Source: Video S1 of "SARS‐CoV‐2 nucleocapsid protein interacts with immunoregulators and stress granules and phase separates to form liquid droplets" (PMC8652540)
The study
The authors express the SARS-CoV-2 nucleocapsid protein (NCAP), an RNA-binding protein, in A549 human lung carcinoma cells without any virus. They ask which host proteins it binds, where it sits in the cell with and without stress, and what physical properties it has.

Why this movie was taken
It is the live-cell view of NCAP under oxidative stress. Cells were transfected with NCAP fused to GFP (green) for about 24 h and treated with arsenite, which is known to induce stress granules, cytoplasmic foci of RNA and protein. Green reports only GFP-NCAP; no separate stress granule marker is shown. Single panel, laser scanning confocal, 60x oil objective, 37 °C. The methods give one image per second for 30 min for cell movies, but the file has only 133 frames and no printed clock, so the real interval is uncertain. No scale bar. The last frame is only partly scanned.

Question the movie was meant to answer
How is GFP-NCAP distributed in arsenite-treated cells, and does that distribution change over time?

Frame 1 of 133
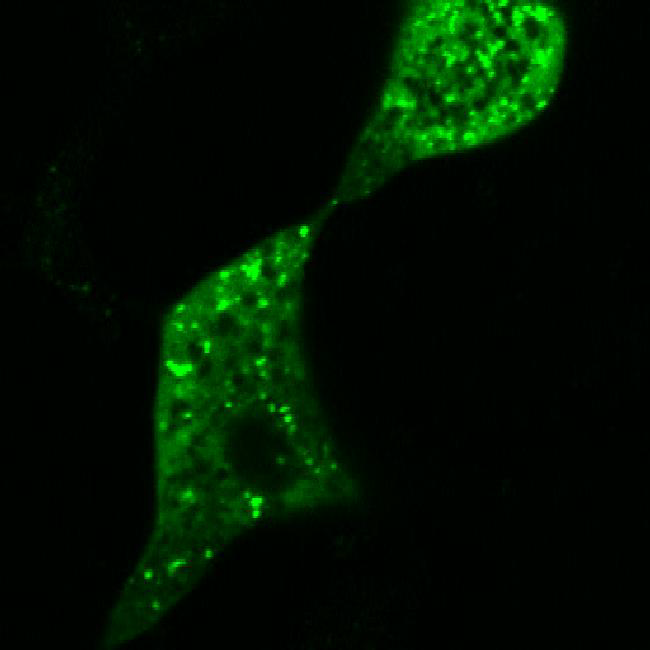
Two transfected A549 lung carcinoma cells are making GFP-NCAP, the viral protein that in infection binds and packages the RNA genome; with no virus here, it can bind only host RNA and proteins. NCAP has RNA-binding domains joined by disordered segments, and in other work it condenses with RNA and its condensates recruit the stress granule protein G3BP1 [PMC7820290]. Arsenite typically triggers eIF2α phosphorylation, so translation initiation stalls and mRNAs released from ribosomes gather with such proteins into granules. The movie probes whether NCAP joins such foci and whether they then move, fuse or dissolve.

NCAP is already split between two cytoplasmic pools at the start: a diffuse one filling each cell, and many bright foci, some compact and some irregular clusters that may be granules touching or partly fused. The large dark area in the lower cell, probably its nucleus, holds little NCAP, and several foci line its edge. Smaller dark holes are probably vesicles or vacuoles that exclude the protein. The upper cell is rounder, brighter and more crowded with foci, suggesting higher expression, which could itself promote condensation. A companion recording of the same cells shows co-expressed RFP-G3BP1 in most of the lower cell's foci, so they are G3BP1-containing condensates; without a pre-arsenite frame or other granule proteins, calling them stress granules remains presumptive. A thin cytoplasmic strand links the cells, perhaps left from division, and carries a small NCAP bead at its upper end.

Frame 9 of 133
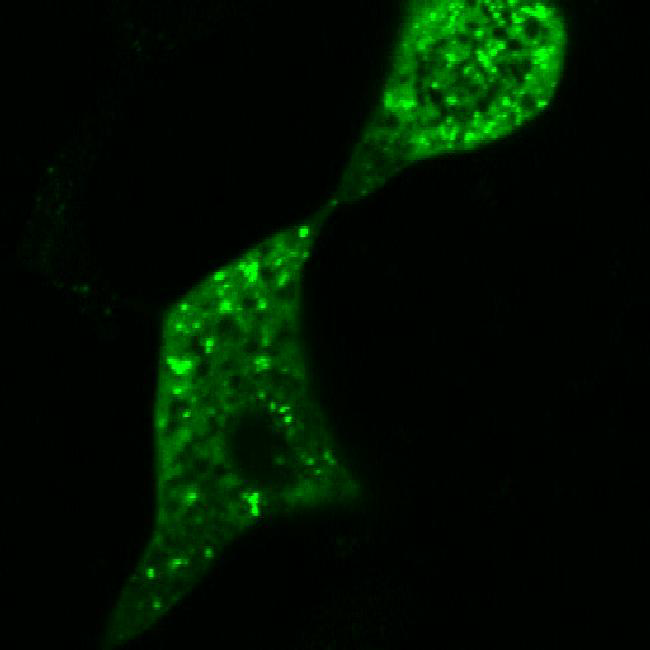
The NCAP foci hold together as individual bodies while shifting and changing shape locally, and the split between diffuse and condensed NCAP stays about the same. In the lower cell, the large focus near the outer edge goes from a broad crescent to a more compact, wedge-like outline over several frames. Just beneath it, a hazy patch of NCAP sharpens by about frame 5 into a separate compact focus; this could be a granule moving into the section or local condensation. The cluster below the nucleus also tightens, its small side pieces becoming harder to tell apart, and a close pair above the nucleus now reads as one patch. These changes would fit neighbouring condensates touching and slowly coalescing, but rotation or drift through the thin confocal section could look the same, so fusion is not yet shown.

The row of foci along the nuclear edge keeps its order and moves only slightly. Such short, undirected shifts suggest granules confined by crowded cytoplasm, cytoskeleton and vesicles, rather than carried long distances by motors. The nucleus remains poor in NCAP, with no sign of import.

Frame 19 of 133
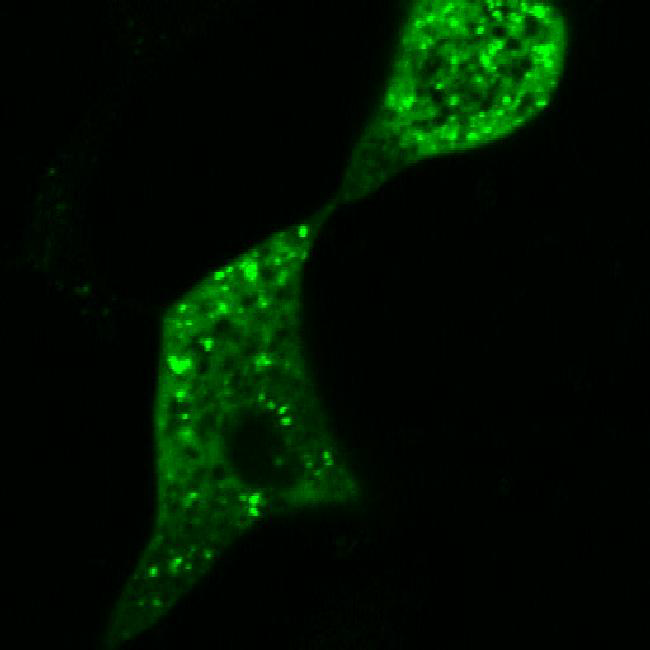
NCAP stays condensed in persistent foci that rearrange locally, with no clear shift of protein between the diffuse and condensed pools. In the lower cell, the large focus near the outer edge briefly draws out a side projection, then settles into a smoother, heart-shaped outline that holds over the last several frames. That is what surface tension would do to a viscous condensate, but its notch persists, so it may instead be two granules pressed together, or one body tilting in the section.

The cluster below the nucleus goes the other way, its bar-like mass loosening into several adjacent spots. This weakens my earlier reading that it was tightening toward coalescence: its granules probably touch and separate without merging, perhaps because they are viscous or held apart by bound RNA and proteins.

The small NCAP bead at the upper end of the strand dims to roughly half and shifts slightly toward the lower cell after about frame 14. It is probably sliding within the strand, or the strand itself is moving through the section.

The row along the nuclear edge still keeps its order, and its members remain distinct despite lying almost side by side. Proximity alone is therefore not enough for rapid fusion here, consistent with local confinement.

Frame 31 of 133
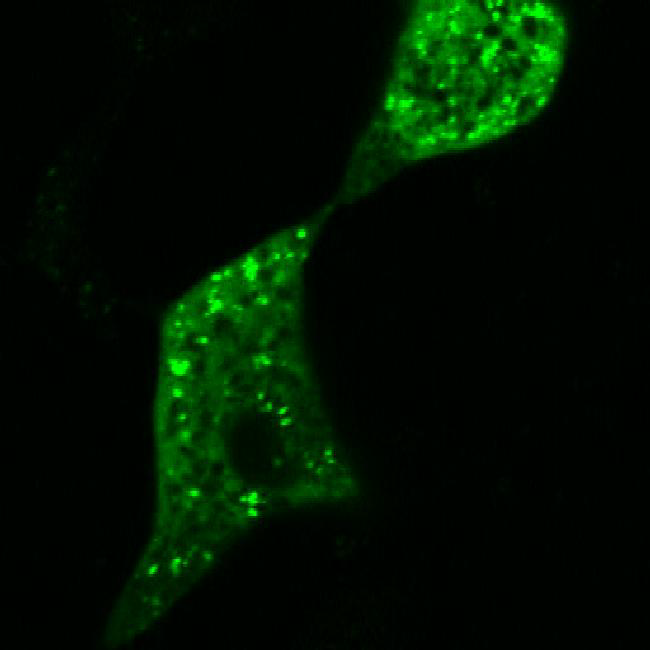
NCAP remains in the same two pools, and its foci still rearrange locally without visible net growth or dissolution. In the lower cell, the large focus near the outer edge becomes more compact and its notch shallower. This mildly favours slow relaxation of a viscous condensate over two granules merely pressed together, though tilting in the section remains possible. Nearer the strand, several foci under the cell edge gather into a brighter, elongated cluster but keep an uneven outline, so they have clustered rather than clearly fused.

The compact focus at the mouth of the strand stays there, shifting only slightly, while the dimmed bead persists within the strand on top of weak diffuse NCAP. The mouth granule is probably held by the surrounding cytoplasm; no granule visibly passes between the cells. In the upper cell, the dark, NCAP-excluding compartments and neighbouring foci shift, so moving vesicles may help jostle the granules. The row at the nuclear edge barely changes, again pointing to confinement.

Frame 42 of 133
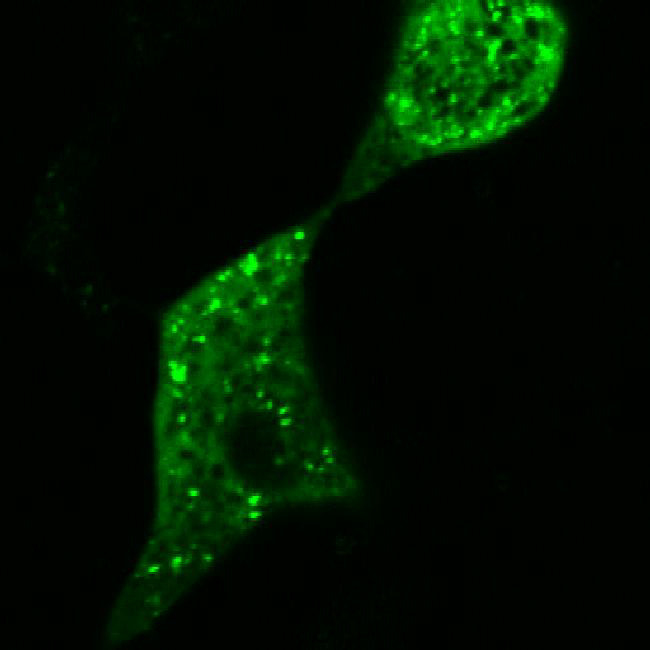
NCAP keeps its two pools, but the foci behave more like granules that stick and regroup than droplets that round up quickly. In the lower cell, the large focus near the outer edge regains a lobed, notched outline and ends up somewhat elongated, so I withdraw the reading that its shallower notch favoured slow relaxation. It is more likely several granules in contact, or an irregular body turning in the section. The small focus just beneath it dims and blurs almost in place but remains faintly visible, so it is probably slipping out of the focal plane; no merger is visible.

The loose cluster below the nucleus resolves early into two compact foci, which then stay separate. Some side granules may have coalesced, but they could equally have moved out of plane.

In the upper cell, some patches between foci darken while others brighten and the overall diffuse level holds, probably because vesicles shift through the section and displace NCAP-rich cytoplasm. The nuclear-edge row again holds its order.

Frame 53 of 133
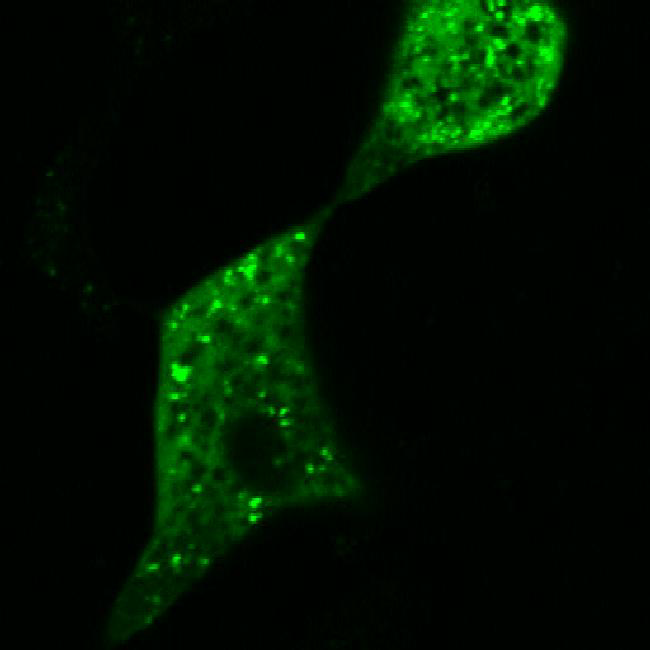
NCAP stays divided between its diffuse and condensed pools, and the foci keep regrouping without clear net growth or loss. Near the strand, the lower cell's brightest cluster under the cell edge spreads into several adjacent spots. That supports granules that touch and separate rather than liquid droplets that merge and round up. The large focus near the outer edge stays lobed and uneven, and the two foci below the nucleus remain distinct despite their closeness.

The small focus just beneath the large one brightens again within the first few frames, in the same place. Its dimming was therefore brief, as a granule moving slightly out of the focal plane and back would show, rather than lasting dissolution.

In the upper cell, diffuse NCAP brightens in one interior patch while other areas darken around sharply outlined NCAP-excluding compartments, with little change overall. Vesicles and cytoplasm are probably trading places in the section. The focus at the strand's mouth still holds its place, consistent with local confinement.

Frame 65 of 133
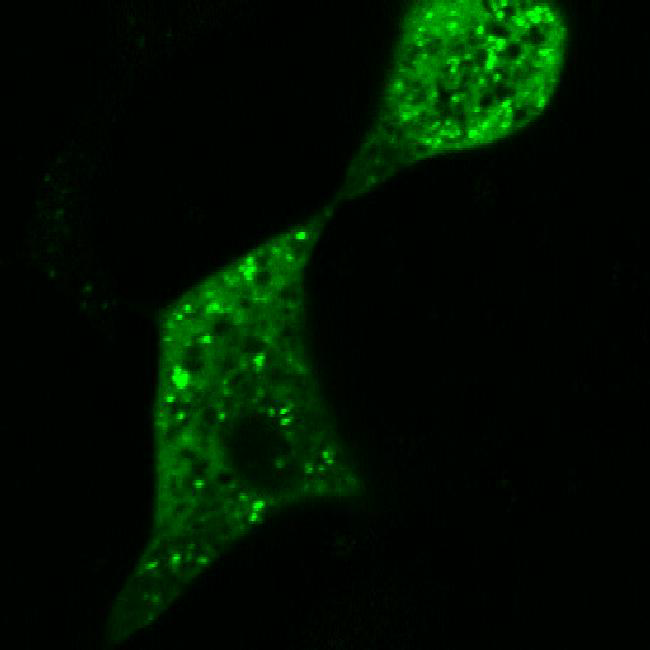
NCAP's condensed pool keeps rearranging by local contact, with no clear gain or loss to the diffuse pool. Below the nucleus, the two foci that had stayed apart now touch and form one elongated, uneven body. Their separation was therefore not permanent, but without rounding this shows contact or overlap in the section, not fusion. The large focus near the outer edge goes from nearly as wide as long to a more elongated body with one bump, which is the opposite of a droplet relaxing toward a sphere and fits clustered granules or a turning, irregular body.

In the upper cell, the bright patch beside its tapering neck breaks up into smaller spots, and a faint focus becomes visible within the neck. The bead in the strand is still present, dim and nearly still, so it gives no sign of granule transfer between the cells. The bright focus at the strand's mouth and the nuclear-edge row hold their places. Dark compartments near the lower cell's outer edge become clearer, probably vesicles shifting through the section among largely confined granules.

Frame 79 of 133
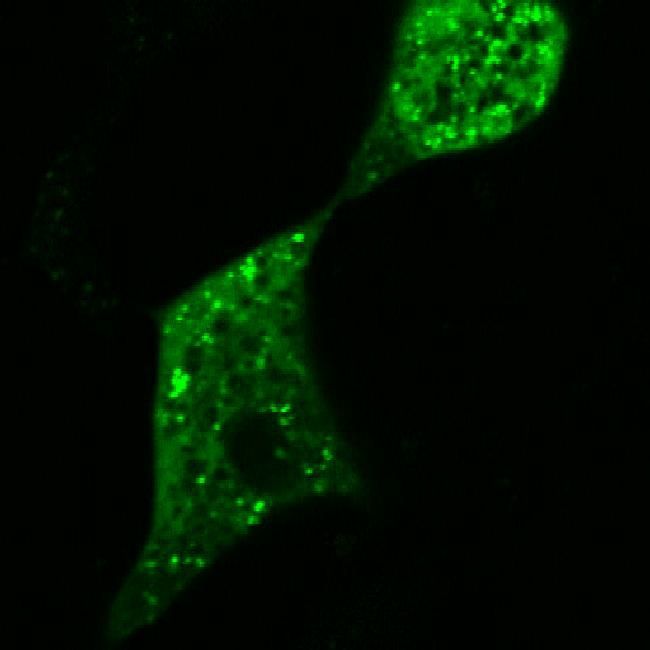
NCAP's large focus near the outer edge gains a neighbour. The small focus beneath it stays separate until about frame 75, then touches the large body and by frame 79 is continuous with it as its lower tip. The joined body is taller and knobbly and does not round up, so this looks like granules adhering, with slow coalescence or overlap in depth still possible. Other contacts come undone: the elongated body below the nucleus again reads as adjacent spots, and the bright patch above the nucleus dims and breaks into smaller spots, by separation, partial dissolution or a change of depth. Together these changes favour reversible adhesion, perhaps between viscous or solid-like cores, over freely coalescing droplets.

A small NCAP spot lying within the dark nuclear region, near its edge toward the cell's pointed corner, jumps by more than its own width over about three frames soon after frame 66, then stops. The nucleus does not move with it, so the spot itself was displaced.

In the upper cell, NCAP-excluding compartments widen and bright patches regroup around them, suggesting that moving vesicles help reshape the clusters. The focus in its neck and the one at the strand's mouth stay put, with no visible granule exchange between the cells.

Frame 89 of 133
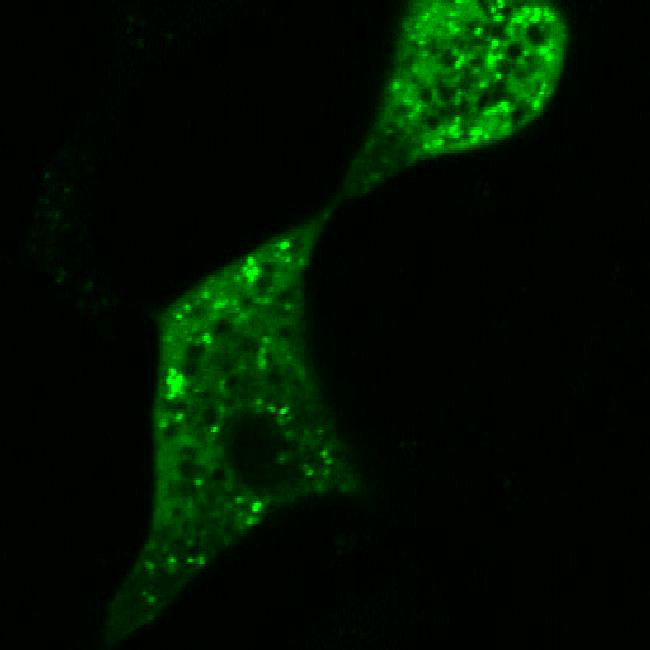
The NCAP granule that had sat at the strand's mouth is now released from its position. It drifts slightly at first, then moves abruptly back into the lower cell by nearly one and a half times its own width over the last three frames, toward the bright cluster under the cell edge. That cluster and the strand barely move, so this is the granule's own displacement rather than a shift of the whole cell. A loosened tether, local cytoplasmic flow or a brief motor-driven pull could each explain it. My earlier view that this granule was stably held now needs limiting: its confinement was temporary. It has not reached the cluster, and it has not crossed to the other cell.

Elsewhere, NCAP stays in the same two pools. The large focus near the outer edge keeps its newly joined neighbour as a lobe at its lower end and does not round up; the spots below the nucleus stay distinct. The nuclear-edge row changes for once, its lower member fading while a dim focus beyond its far end brightens, probably by shifts in depth. In the upper cell, a round NCAP-excluding compartment becomes prominent near the outer rim with foci around it, probably a vesicle entering the section. The focus in the neck fades, by defocus or partial dissolution.

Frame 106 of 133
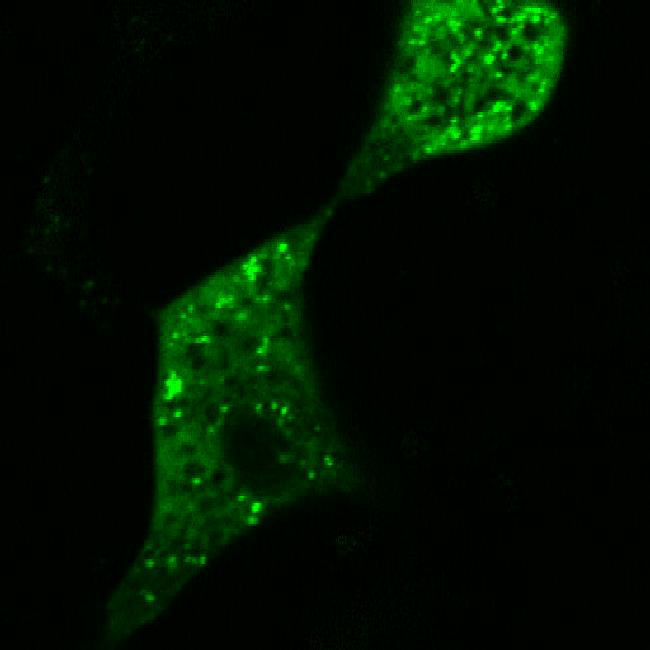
The released NCAP granule creeps inward a little further, by less than its own width, and stops by about frame 95: it then stays beside a few small foci near the strand's mouth, close to the bright cluster under the cell edge but separate from it. A short jump followed by arrest suggests that it was briefly freed or pulled and then trapped again by cytoskeleton or crowded cytoplasm; sustained motor transport is less likely. The bead in the strand remains at nearly the same place, so it may be a small held granule, and it shows no passage between cells.

NCAP otherwise keeps both pools. The large focus near the outer edge becomes more compact without becoming round, and the two spots below the nucleus remain distinct, again favouring adhesion or slow relaxation over rapid fusion. The foci along the top of the nucleus now form a flatter row, with the newly brightened focus at its far end. Beside the nucleus, toward the cell's pointed corner, fewer foci remain visible, but the corner's diffuse NCAP fades too, so that part of the cell is probably retracting or leaving the section rather than its granules dissolving. In the upper cell, the NCAP-excluding compartments and bright patches continue to rearrange together.

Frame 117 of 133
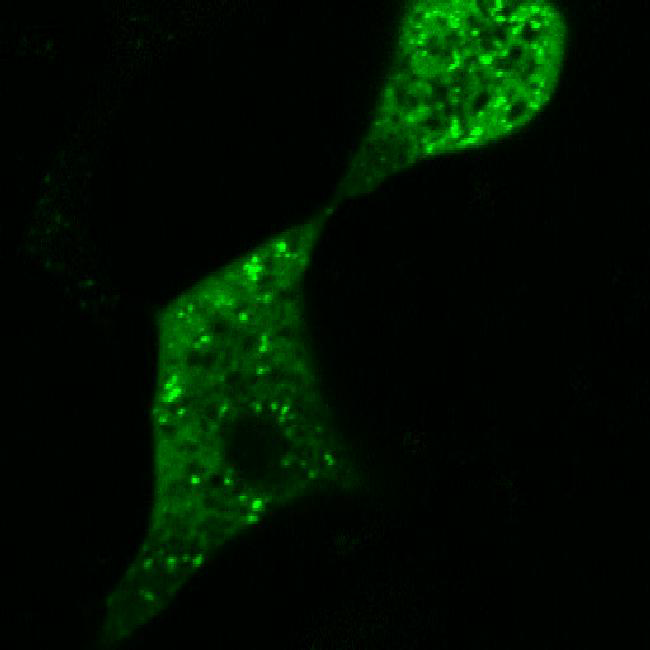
NCAP's largest condensed body loosens again, while the diffuse pool shows no clear gain or loss. In the lower cell, the compact focus near the outer edge becomes dimmer and separates into adjacent elongated parts over several frames. Its last compaction therefore did not produce a stable, rounded droplet, which supports a cluster of reversibly adhering granules, although tilting or a change of depth could also contribute. The two spots below the nucleus remain distinct. In the cell's lower extension, a close pair of foci now reads as one compact spot, a candidate merger that could still be overlap.

The granule that jumped from the strand's mouth stays beside the bright cluster, so its arrest persists. The speck in the strand becomes clearer but stays at the same place, strengthening the case for a small held granule rather than one crossing between cells. In the upper cell, patches along the rim next to the neck regroup around NCAP-excluding compartments, while the neck remains dim and largely free of bright foci.

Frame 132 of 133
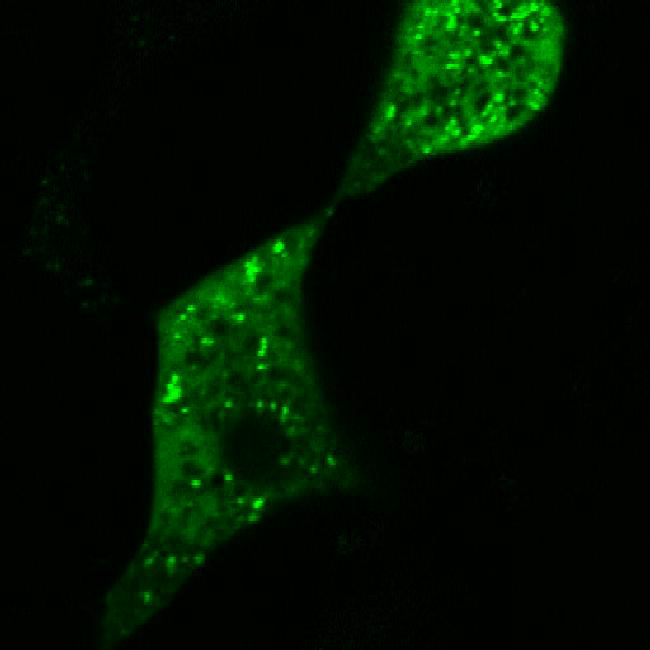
NCAP's condensed bodies regroup once more, and the diffuse pool still shows no clear gain or loss. In the lower cell, the parts of the large focus near the outer edge gather again into a brighter, knobbly and still elongated body. Having taken up a neighbour, loosened and regathered without rounding, it is best read as a cluster of adhering granules, though turning within the section could contribute. The small foci beside the granule that jumped from the strand's mouth dwindle to about one, possibly by local coalescence or a change of depth, and the granule itself stays compact. It stays separate from the neighbouring cluster.

In the upper cell, a bright focus appears beside the neck fairly abruptly, then persists while dimming. It probably moved into the section, because no gradual growth is visible. The strand speck stays put.

Overall, NCAP keeps persistent, mostly confined cytoplasmic foci and an NCAP-poor nucleus throughout. The movie shows local remodelling without clear net assembly or dissolution, but cannot by itself establish the foci as stress granules or measure their fluidity.

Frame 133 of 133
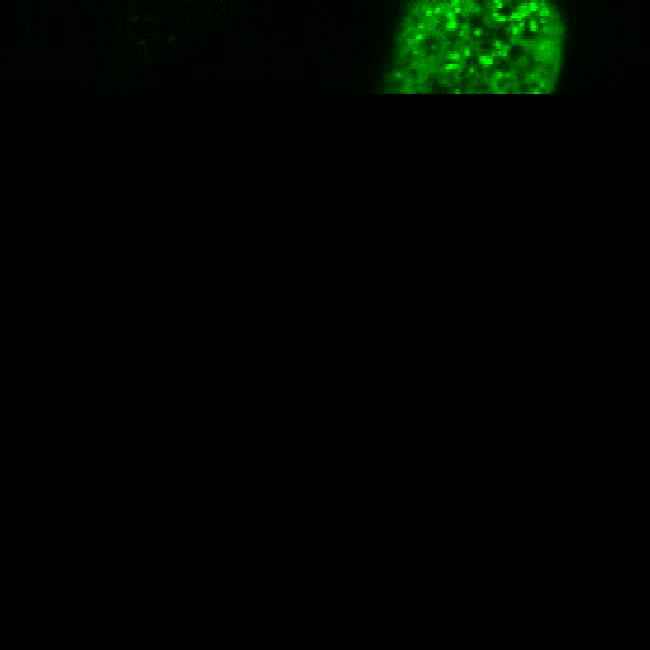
In the only region recorded, the upper part of the upper cell, NCAP still occupies the same two pools: bright foci and a diffuse background, packed around dark NCAP-excluding compartments. Individual foci and compartments have shifted slightly, as between earlier frames, so this last glimpse adds no sign of net assembly or dissolution. The scan stopped partway, so the absence of the lower cell, its nucleus and the strand says nothing about NCAP there; the granules have not dissolved as far as this frame can tell.

The conclusion therefore rests on the preceding frames: under arsenite, NCAP stays in persistent cytoplasmic foci that jostle, cluster and separate locally. Whether NCAP exchanges between these foci and the diffuse pool cannot be read from steady brightness, because molecules could swap continually without changing either pool; photobleaching recovery would test that. G3BP1 alone cannot settle what the foci are, because NCAP condensates in other cells recruited G3BP1 but not the other granule proteins examined [PMC7820290]. Markers such as TIA1 or eIF3, with and without arsenite, would separate stress granules from NCAP–G3BP1 condensates.

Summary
NCAP binds RNA and, in other work, condenses with it and recruits the stress granule protein G3BP1 [PMC7820290]; arsenite typically stalls translation and frees mRNA for such condensates. At frame 1, both A549 cells already hold NCAP in a diffuse cytoplasmic pool and many bright foci, while the lower cell's presumed nucleus is NCAP-poor. This arrangement persists to frame 132.

The foci mainly jostle and regroup. The lower cell's large focus near the outer edge compacts by frame 31, is lobed by 42, takes up the small focus beneath it at frames 75–79, loosens around 117 and regathers by 132, without becoming a stable round droplet. Two foci below the nucleus touch around frame 65 and read as separate spots again by 79. The nuclear-edge row stays largely confined until about frame 79, then flattens as one member fades and another brightens. One granule leaves the strand's mouth at frames 86–89 and stops by about 95. A small bead in the strand dims and shifts slightly toward the lower cell between frames 14 and 42, then holds still. In the upper cell, foci shift around NCAP-excluding compartments, probably vesicles. The real interval is uncertain, so frame numbers are the only reliable times.

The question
The movie answers this partly. In arsenite-treated cells, GFP-NCAP is both diffuse in the cytoplasm and concentrated in many foci, and is scarce in the one visible nuclear region (frames 1, 31, 65, 106). The overall distribution does not clearly change through frame 132: the diffuse level stays within about 5%. The lower cell's share of NCAP in foci falls slightly, but its pointed corner leaves the section and the brightest foci are clipped on the display, so this is not evidence of dissolution. Frame 133 records only the upper part of the upper cell and shows foci there.

A companion recording of the same cells shows RFP-G3BP1 at about three quarters of the lower cell's foci at the start, far above chance overlap, so these are G3BP1-containing condensates. That still does not make them ordinary stress granules. NCAP condensates in other work held G3BP1 but not the other granule proteins examined [PMC7820290], NCAP-GFP suppressed arsenite-induced granules in A549 cells [PMC9215227], and excess G3BP1 alone can drive granule assembly [PMC13036192]. Foci are present from the start, so the movie shows neither their assembly nor that arsenite caused them. Steady brightness cannot reveal molecular exchange, and one optical section can mimic fusion or loss.

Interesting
1. A small NCAP spot persists within the dark nuclear region, toward the cell's pointed corner. It jumps by more than its own width at frames 66–70 while the nucleus stays still, and by frames 117–126 it lies beside cytoplasmic foci at the nuclear edge. The companion recording shows G3BP1 there too. I think it is probably a cytoplasmic granule in a nuclear fold or overlapping the nucleus, but true intranuclear NCAP is not excluded. Z-stacks with a nuclear envelope marker would test this.

2. A small NCAP focus docks onto the large one at frames 75–79 and remains as a lobe through about frame 106 without the body rounding, while other contacts come apart (frames 79, 117). They could be adhering granules with viscous or solid-like cores. I am moderately sure of the clustering and unsure of the material state. Fast volumetric imaging and photobleaching recovery would separate slow fusion, turning and molecular exchange.

3. The granule at the strand's mouth stays for most of the movie, then shifts by nearly one and a half times its own width in three frames and stops (frames 65, 86–89, 95, 106); G3BP1 moves with it in the companion recording. This could reflect a released tether, a brief motor pull or cytoplasmic flow. I am confident of the displacement, not its cause. Tracking many granules with labelled microtubules, with and without nocodazole or dynein inhibition, would test this.

